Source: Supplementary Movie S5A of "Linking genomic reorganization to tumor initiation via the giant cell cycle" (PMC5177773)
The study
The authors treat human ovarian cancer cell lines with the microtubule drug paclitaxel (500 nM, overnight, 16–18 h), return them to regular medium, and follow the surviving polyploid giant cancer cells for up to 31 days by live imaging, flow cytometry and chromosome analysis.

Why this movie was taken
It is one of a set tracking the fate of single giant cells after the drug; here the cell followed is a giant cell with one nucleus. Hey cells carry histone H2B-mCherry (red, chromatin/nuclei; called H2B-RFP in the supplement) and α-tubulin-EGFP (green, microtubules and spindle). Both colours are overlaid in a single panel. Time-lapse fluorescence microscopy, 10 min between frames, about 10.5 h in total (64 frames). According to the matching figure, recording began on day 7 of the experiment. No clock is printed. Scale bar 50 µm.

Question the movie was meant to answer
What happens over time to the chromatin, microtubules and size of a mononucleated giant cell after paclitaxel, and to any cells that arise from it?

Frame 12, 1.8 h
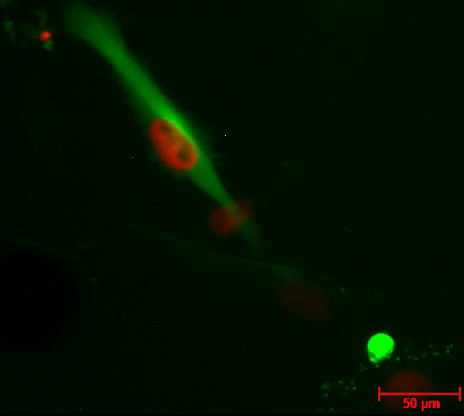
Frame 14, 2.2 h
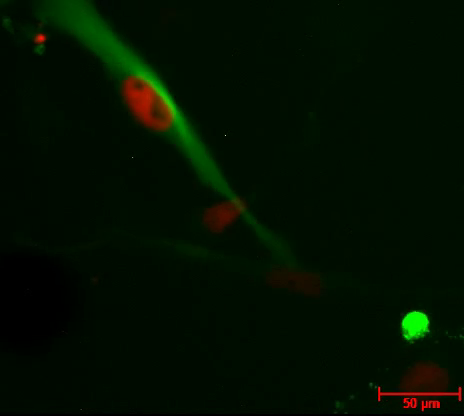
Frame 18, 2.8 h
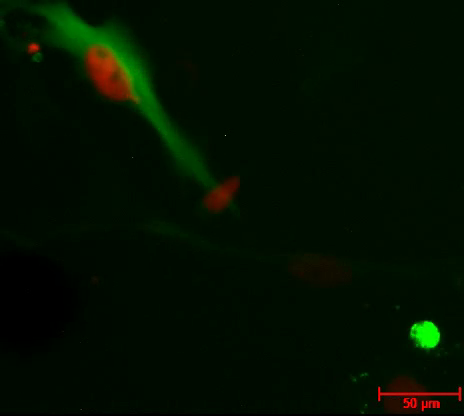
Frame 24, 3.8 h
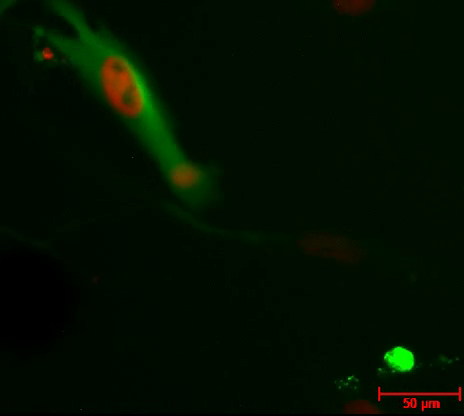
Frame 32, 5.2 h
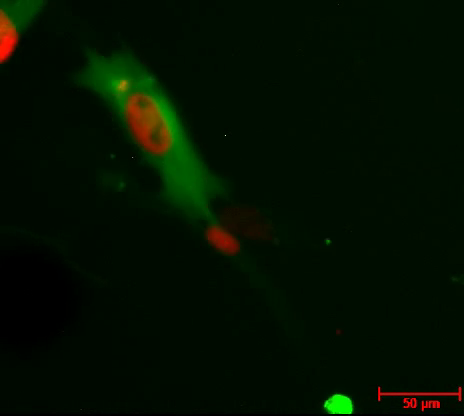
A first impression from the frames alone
A small nucleus leaves the giant's nucleus without mitosis, but the giant loses no H2B. Seen: a knob, then a tail, then a roughly 6 µm H2B bead form on the nucleus, separate by 3.3 h and travel to the rear, while the giant's chromatin stays decondensed and no spindle forms. Seen: the giant's H2B rises by about 6% while the body is attached and returns to its earlier level afterwards, while the body's own signal doubles in about 30 minutes. Inference: a bud should cost its parent chromatin, so this accounting favours a second nucleus lying over, under or inside the giant. Against a neighbour: no approaching nucleus is seen before 2.7 h, although the giant's front was out of view and could have hidden one. It matters because this is the event read as amitotic budding.

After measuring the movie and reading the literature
The "budding" nucleus is probably a passing cell
In one movie of a drug-treated giant cancer cell, a small nucleus that seems to pinch off takes no measurable DNA label from the giant, briefly covers one of its nucleoli, and comes out with the very faint tubulin label of nearby ordinary cells, so it is more likely a separate small cell that slid over, under or through the giant, although its arrival was not seen.

What could not be tested comes first: only one colour marks all chromatin, there is no z-stack or membrane marker, and a search for a nucleus approaching before frame 17 found none. The claim is about one event.

That event is real. At the rear pole of the giant's nucleus a bright point appears in frame 17, becomes a tail, then a bead, and from frame 21 is a separate nucleus that runs to the rear. There is no spindle; the paper calls it budding.

A bud must cost its parent chromatin. The giant's summed histone signal is 199-204 before, 213-222 while the body is attached, and 203-206 just after. The body carries about 19 units when first separate, 37 two frames later and 82 before it divides, so the giant should have fallen to 150-182. A neighbour is steady and known debris crossing the giant adds most of its signal. The method is not perfect: one body reads 82, 66 and 86 through mitosis, and the giant's rise is smaller than the body.

A local test agrees. Only the rear nucleolus brightens, from about 0.58 to 0.70-0.76 of the nuclear median, in frames 17-20 alone. Extra chromatin lay in the light path there.

Cytoplasm also disagrees with budding. Tubulin around the body is 4-9 counts, neighbours 1-4, the giant 34-69, and the body soon shows its own dim process. It divides into nuclei close to a free neighbour's in histone.

Repeats: S3A fits in 2 of 2 bodies. In its red copy the cluster goes from about 620 to about 900, two nuclei of 140 leave, and the mother returns to 594-620 (also 27, 34). S6A goes partly against: its giant gains 0.15 relative to a reference giant in one step, releases bodies worth 0.30, and ends about 12% below its start. A body already lying over it at the start, or real budding, would explain that; I cannot tell which. So 3 of 5 bodies, in 2 of 3 recordings, cost the mother at most about 5%.

The paper's fixed images show small nuclei tied to giants by chromatin threads. They concern other cells, but they keep budding possible, and a tiny bud that regrows is not excluded. Over, under and inside cannot be separated, so an escaping internalised cell stays possible.

The paper credits the mother's growth to endoreplication; I found no chromatin balance in its text, Figures 2 and 4 or S1. The nearest paper opened, PMC9957731, describes both budding and entosis without this accounting. Photoconverting the giant's histone alone would settle it.

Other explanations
(a) Amitotic budding, the authors' reading, about 12%. FOR: bead and tail joined to the nucleus, no visible approach; Figure 4 shows small nuclei linked to giants by chromatin threads in fixed cells; the S6A mother loses about 12%. AGAINST here: no H2B loss, transient gain, nucleolus filled in, low tubulin. A very small bud that regrows within two hours is not excluded: a loss of 1-2% would not be seen.
(b) An internalised cell escaping, about 15%. FOR: explains the unseen approach and separate dim cytoplasm. AGAINST: the giant's H2B is flat for 16 frames and jumps only at 17, so it was not over the nucleus before; no vacuole seen in green.
(c) A second nucleus belonging to the giant, about 5%. AGAINST: low tubulin after exit.
(d) Focus, rescaling or compression artefact in the accounting, about 3%. AGAINST: steady neighbour, debris control, two encodings. FOR: 20% swings through mitosis.

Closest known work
Nearest opened: PMC9957731 (opened in part; organoids, membrane GFP and H2B-mCherry). Same: a hot spot and extruded chromatin aggregate called nuclear budding, and, separately, entosis of neighbours by giants. Differs: no chromatin accounting in the passages read. PMC5177773 (source, opened in part): same event, read as budding. PMC11394378 (opened in part): a commentary supporting amitosis; says giant cells were once dismissed as culture artefacts, not this objection. Search abstracts only, not opened: PMC8334289, PMC7563411 (an internalised cell can stay alive and leave its host), PMC8534218, PMC9142539. Left as new: the H2B balance, nucleolus-overlay and tubulin tests on this published event. Cells crossing or leaving other cells is known; seven searches found no such test, which is not proof of absence.

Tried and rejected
Bleaching or gain drift: rejected, neighbour steady at 46-50. Saturation: almost none in frames 14-28. Debris on the giant in frames 17-20: rejected, separate near (30,48). Search for the approaching nucleus in frames 10-16 with boosted contrast: negative, counts against. S6A: first left undecided, now measured against the second giant: half the exported signal appears in one step, half is lost by the mother; the left giant's constancy is assumed. One S3A view used the wrong window, redone. S3A rises in one step, and S3B's background jumps at frames 18-19 just before, so a gap in recording or a focus change there is possible; the background was subtracted and the before/after balance does not depend on the step.

